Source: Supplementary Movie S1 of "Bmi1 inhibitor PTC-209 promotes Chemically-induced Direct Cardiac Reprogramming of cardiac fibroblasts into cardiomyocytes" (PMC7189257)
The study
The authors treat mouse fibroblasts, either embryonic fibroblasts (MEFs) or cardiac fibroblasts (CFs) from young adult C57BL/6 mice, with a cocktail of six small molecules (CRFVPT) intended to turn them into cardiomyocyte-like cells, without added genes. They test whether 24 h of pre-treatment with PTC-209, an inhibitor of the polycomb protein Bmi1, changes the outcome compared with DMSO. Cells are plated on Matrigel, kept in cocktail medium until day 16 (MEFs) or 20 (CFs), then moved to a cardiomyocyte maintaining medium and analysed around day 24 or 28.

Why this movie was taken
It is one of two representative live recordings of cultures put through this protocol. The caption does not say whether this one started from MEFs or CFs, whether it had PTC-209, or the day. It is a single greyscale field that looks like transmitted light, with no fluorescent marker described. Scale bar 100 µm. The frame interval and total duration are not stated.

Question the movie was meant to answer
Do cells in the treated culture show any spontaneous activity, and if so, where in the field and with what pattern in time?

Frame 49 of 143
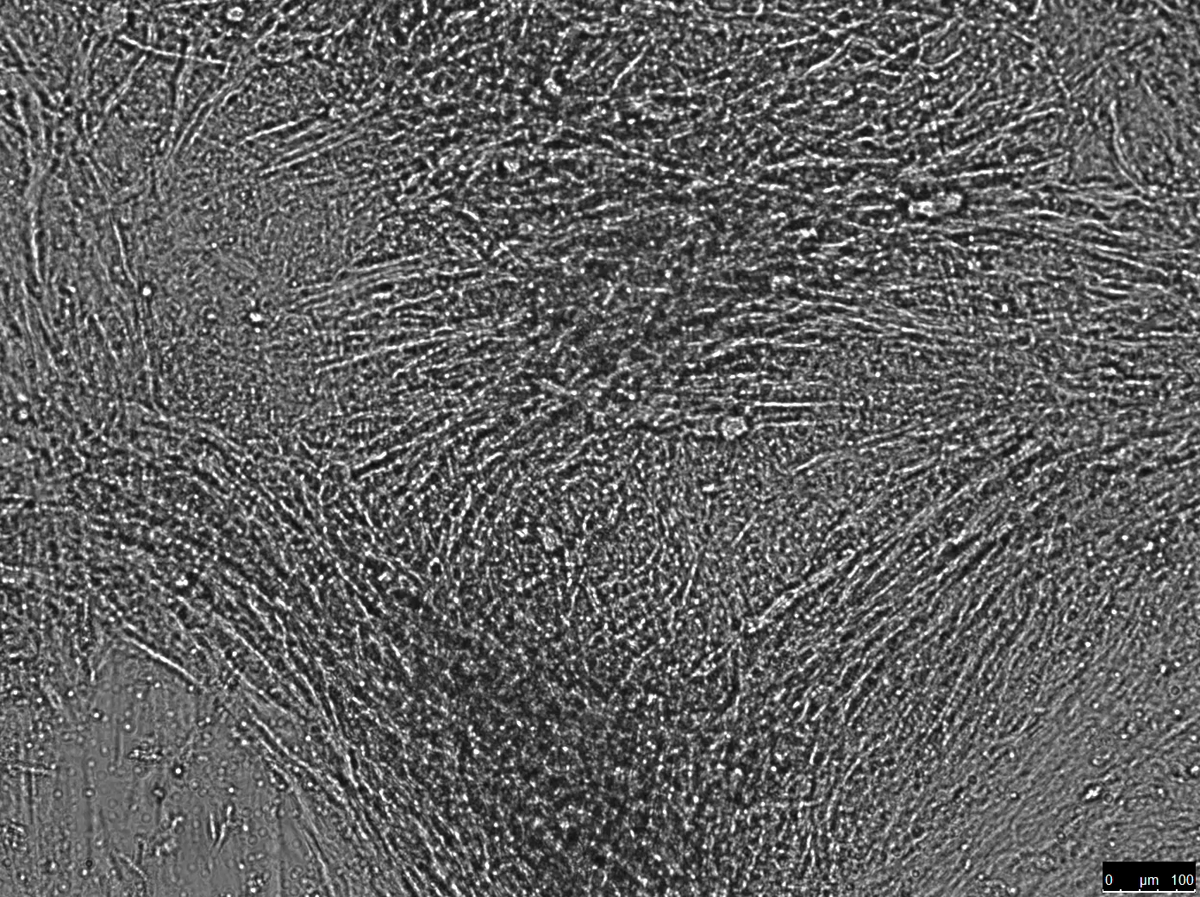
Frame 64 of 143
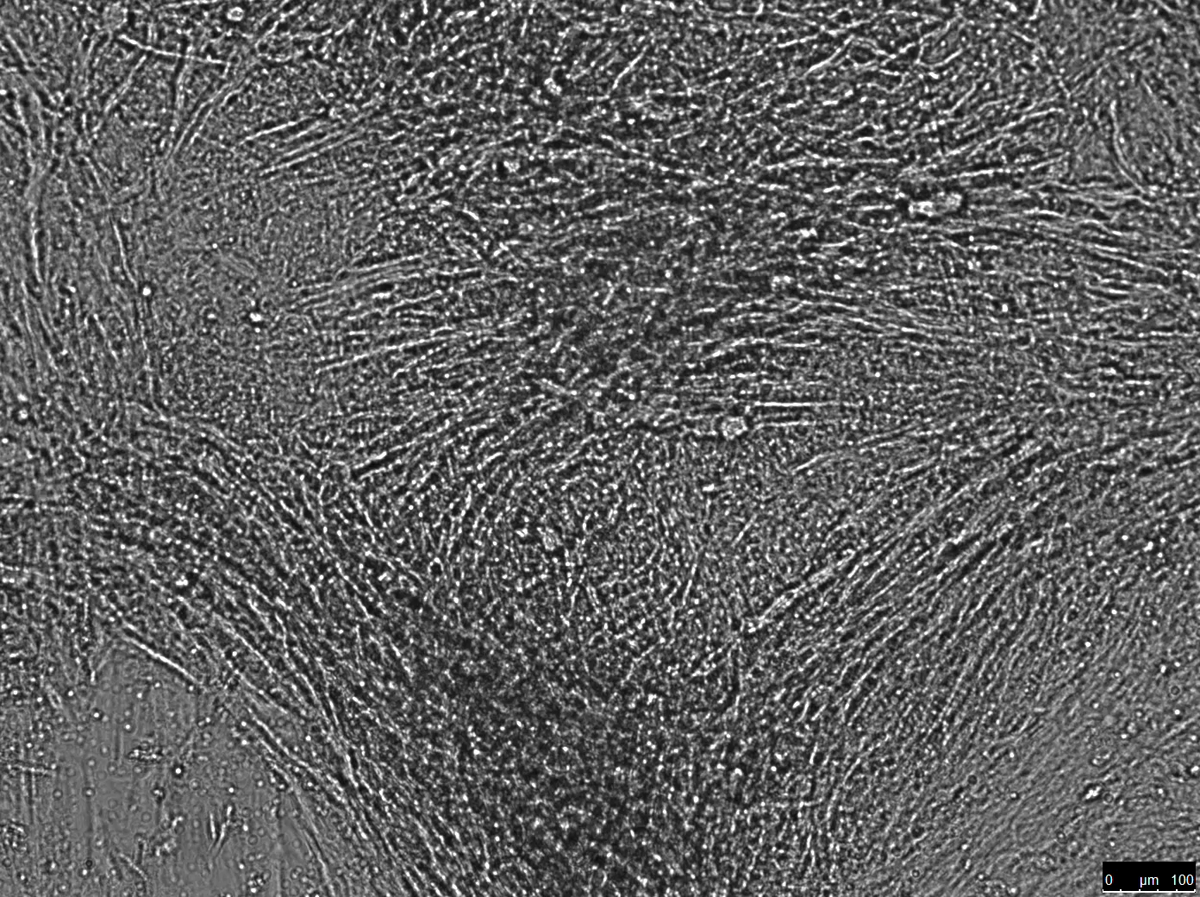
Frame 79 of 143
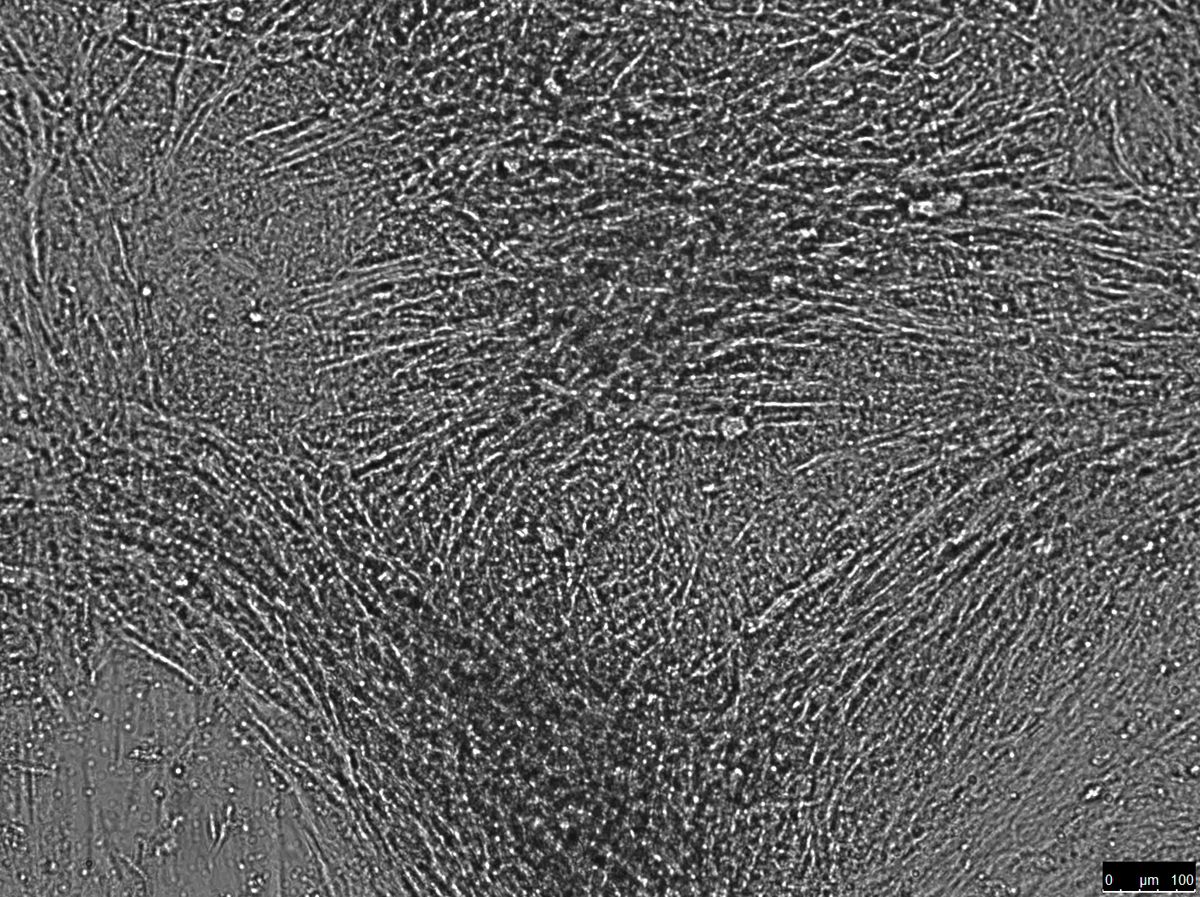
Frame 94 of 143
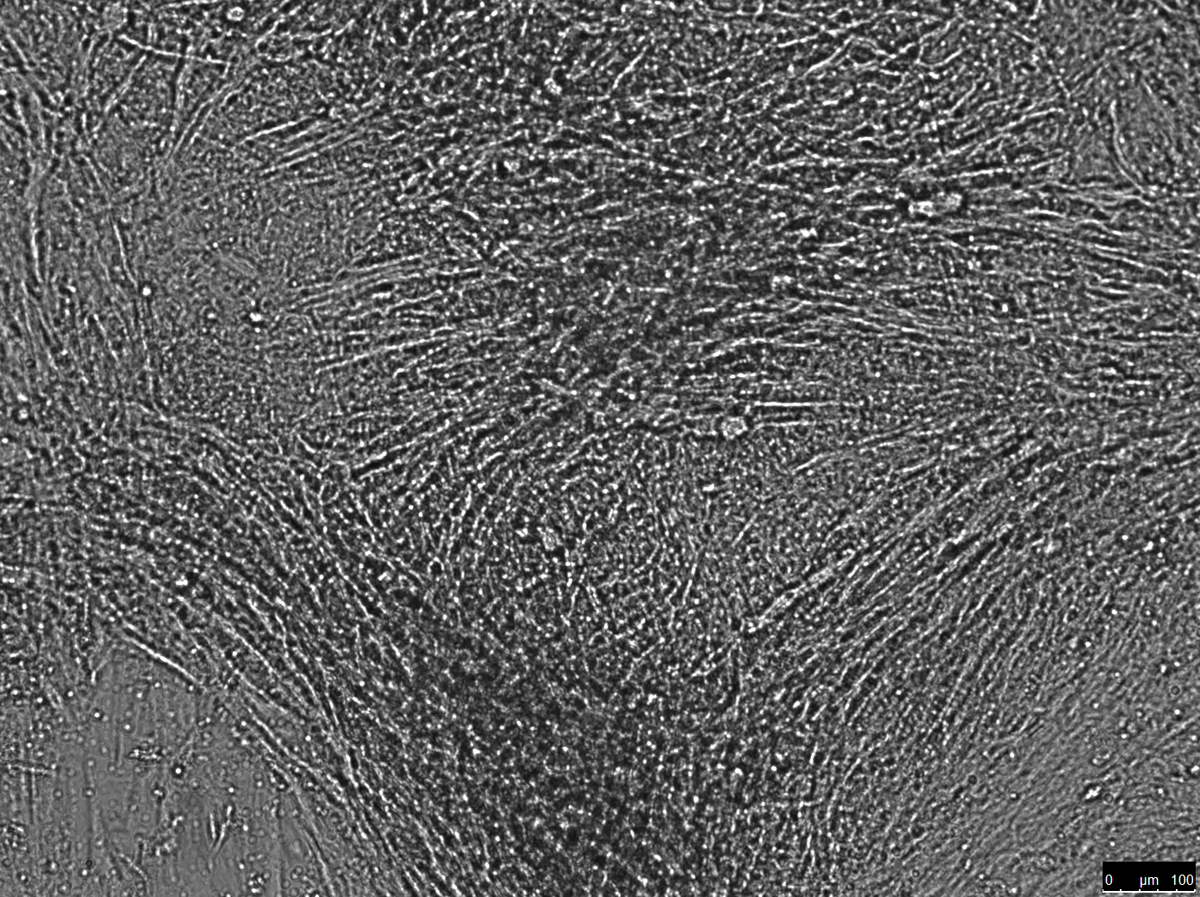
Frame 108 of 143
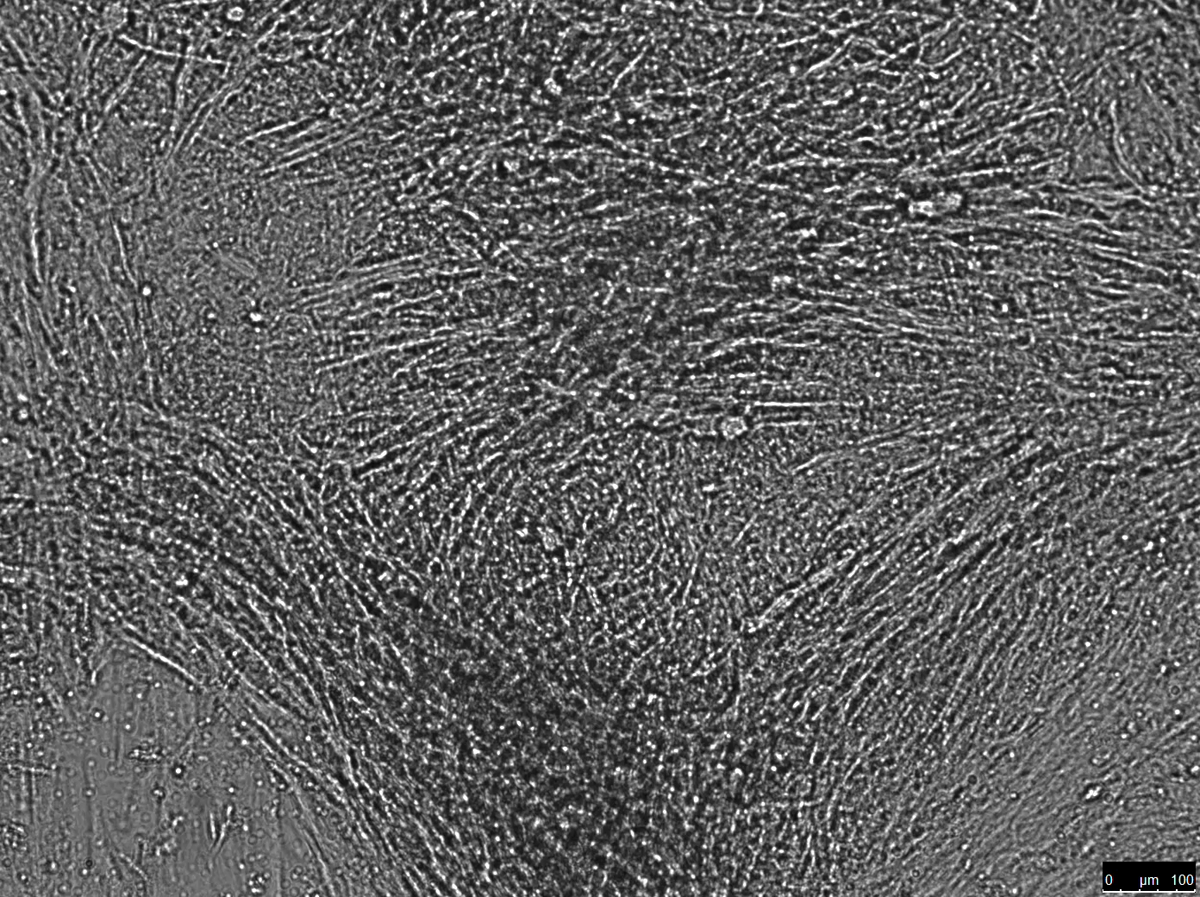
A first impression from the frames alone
The most regular pacemaker is not reset when the mass around it contracts off-beat. At frame 81 the arc, inner-arc strip and thick lower-central mass shorten together, across nearly 1 mm. The flank fires at 77, 83 and 90, so its 6-7-frame rhythm continues on schedule. Excitation that reached the flank pacemaker should usually reset it. Its persistence suggests a protected focus (entrance block, as in parasystole), or that the mass moved only mechanically at 81. It also suggests that pulling on the flank does not trigger it. These mechanisms are inferences from movement alone.

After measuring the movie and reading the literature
A beating strand ignores its contracting neighbours
In one movie of fibroblasts chemically turned into heart-like cells, one beating strand kept its steady rhythm through all 22 beats while neighbouring strands contracted, most simply because they are not electrically connected, although that cause was not tested.

What cannot be tested comes first: there is no voltage, calcium or connexin measurement, no pacing, no second movie and no frame interval. The timing is measured; the cause is inferred, for one strand in one movie.

The movie shows a dense sheet of reprogrammed fibroblasts in which many strands twitch on separate schedules. The flank strand beside the lower-central mass is real and steady. It shortens 22 times, every 6.64 frames, and detection without assumed timing finds the same 22 beats, with 5-6% interval variation. Beats at 76.7, 83.0 and 90.7 match the first reader's 77, 83 and 90. 'Most regular' is only marginal.

The event at frame 81 is real but was misdescribed. Two strands fire in the same frame: an inner strip running into the right part of the mass, with ten events in the movie, and the arc, with three. Strain follows those strands. The flank does not contract at 81 (amplitude 0.01). Whether it was pulled is only suggestive.

The strip fires all over the flank's cycle, so the movie itself supplies the phase-response test the first reader asked for. Seven of ten strip events fall clearly between flank beats. They leave the flank's interval unchanged: reset gain -0.022 +/- 0.042, where full reset is 1, and no two-sided shift (-0.004 +/- 0.16 frame). Larger, looser sets agree, and simulation would have caught a gain of 0.2. Nor do other strands follow the flank above chance. The two ends of the strip fire together ten times in ten, so linkage is detectable. Compression frames and drift do not explain the rhythm.

Evidence against full independence: at strip event 101 a slightly early flank onset is possible; the low-left strand coincides with the flank in three of five events, probably template overlap, and the top strand in seven of 24, not significant after correction. Weak coupling is therefore not excluded.

The simplest explanation is that these strands are not electrically joined. Entrance block or parasystole assumes connected host tissue around a protected focus, and no host rhythm or exit conduction is seen. Published mechanical entrainment takes about 15 minutes, too slow to test here.

The paper calls the movie a representative video of beating areas and counts clusters; nothing in the text passages, Figs 1-4 or Fig. S1 reports timing or synchrony. Independent rhythms in unlinked heart cells are long known. What remains is a clean count for one strand in chemically reprogrammed cells, of modest interest.

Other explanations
1. Weak coupling below detection: about 10%. Reset gains under about 0.1 or timing shifts under about 0.3 frame are not excluded; event 101 is the one place where a small advance is possible.
2. Entrance block as in parasystole: about 8%. For: no reset. Against: strands do not follow the flank above chance, so there is no sign of one-way exit, and no shared host rhythm is seen. Movement alone cannot separate it from plain non-coupling.
3. Refractory flank at 81: rejected for this event (phase 0.65); strict strip events span 1.6-5.5 frames after a beat.
4. Mass moved only passively at 81: partly true. Arc and strip shorten; surrounding tissue, possibly the flank, is carried along.
5. Compression, drift or vibration: rejected. Movement is local and convergent, the period does not match the 3-frame key frames, and drift was removed.
6. Pulling triggers or resets the flank: no sign beat by beat, but the size of the pull on the flank was not established. Slow mechanical entrainment over about 15 minutes (PMC5797104) cannot be tested.

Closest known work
Nearest: PMC3123623 (passages opened). Cardiomyocytes not in contact beat with independent, uncorrelated rhythms; a linking fibroblast can synchronise them, with lapses. Same: independent rhythms. Differs, and what is left as new: a spontaneous phase-response measurement for one strand in a crowded chemically reprogrammed culture.
PMC8178324 (passages opened): clusters synchronise when attached and recover shorter intervals after separation.
PMC12900431 (passages opened): stimulated phase-response curves in hiPSC-CM spheroids and modulated parasystole; there stimuli shift the rhythm.
PMC5797104 (passages opened): mechanical entrainment takes about 15 min.
PMC7953844 (passages opened): beating gene-factor iCMs; no synchrony analysis in the passages read.
PMC12666964 (search listing only): clinical parasystole defined by entrance block.

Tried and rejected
ICA split the flank over several components; replaced by template unmixing. First beat times were distorted by arc motion at 66-92 and used seeded windows; a check repeats detection without seeds. A phase-step search at every frame gave -0.67 to 0.75 frame, 81 among the smallest. Coincidences that went against independence: low-left/flank 3 of 5 (nominal p < 0.01), not trusted because the low-left template used frames 36 and 64, when the flank also moves; top/flank 7 of 24 (p 0.036), does not survive 55 comparisons and the follow test does not support it (3 of 24, p 0.88). Upper, low-left and centre strands show non-significant phase clustering (Rayleigh p 0.10, 0.18, 0.12, few events). Successive flank intervals are negatively correlated in a check (-0.43), which timing error alone produces. A protected focus was dropped as the lead.

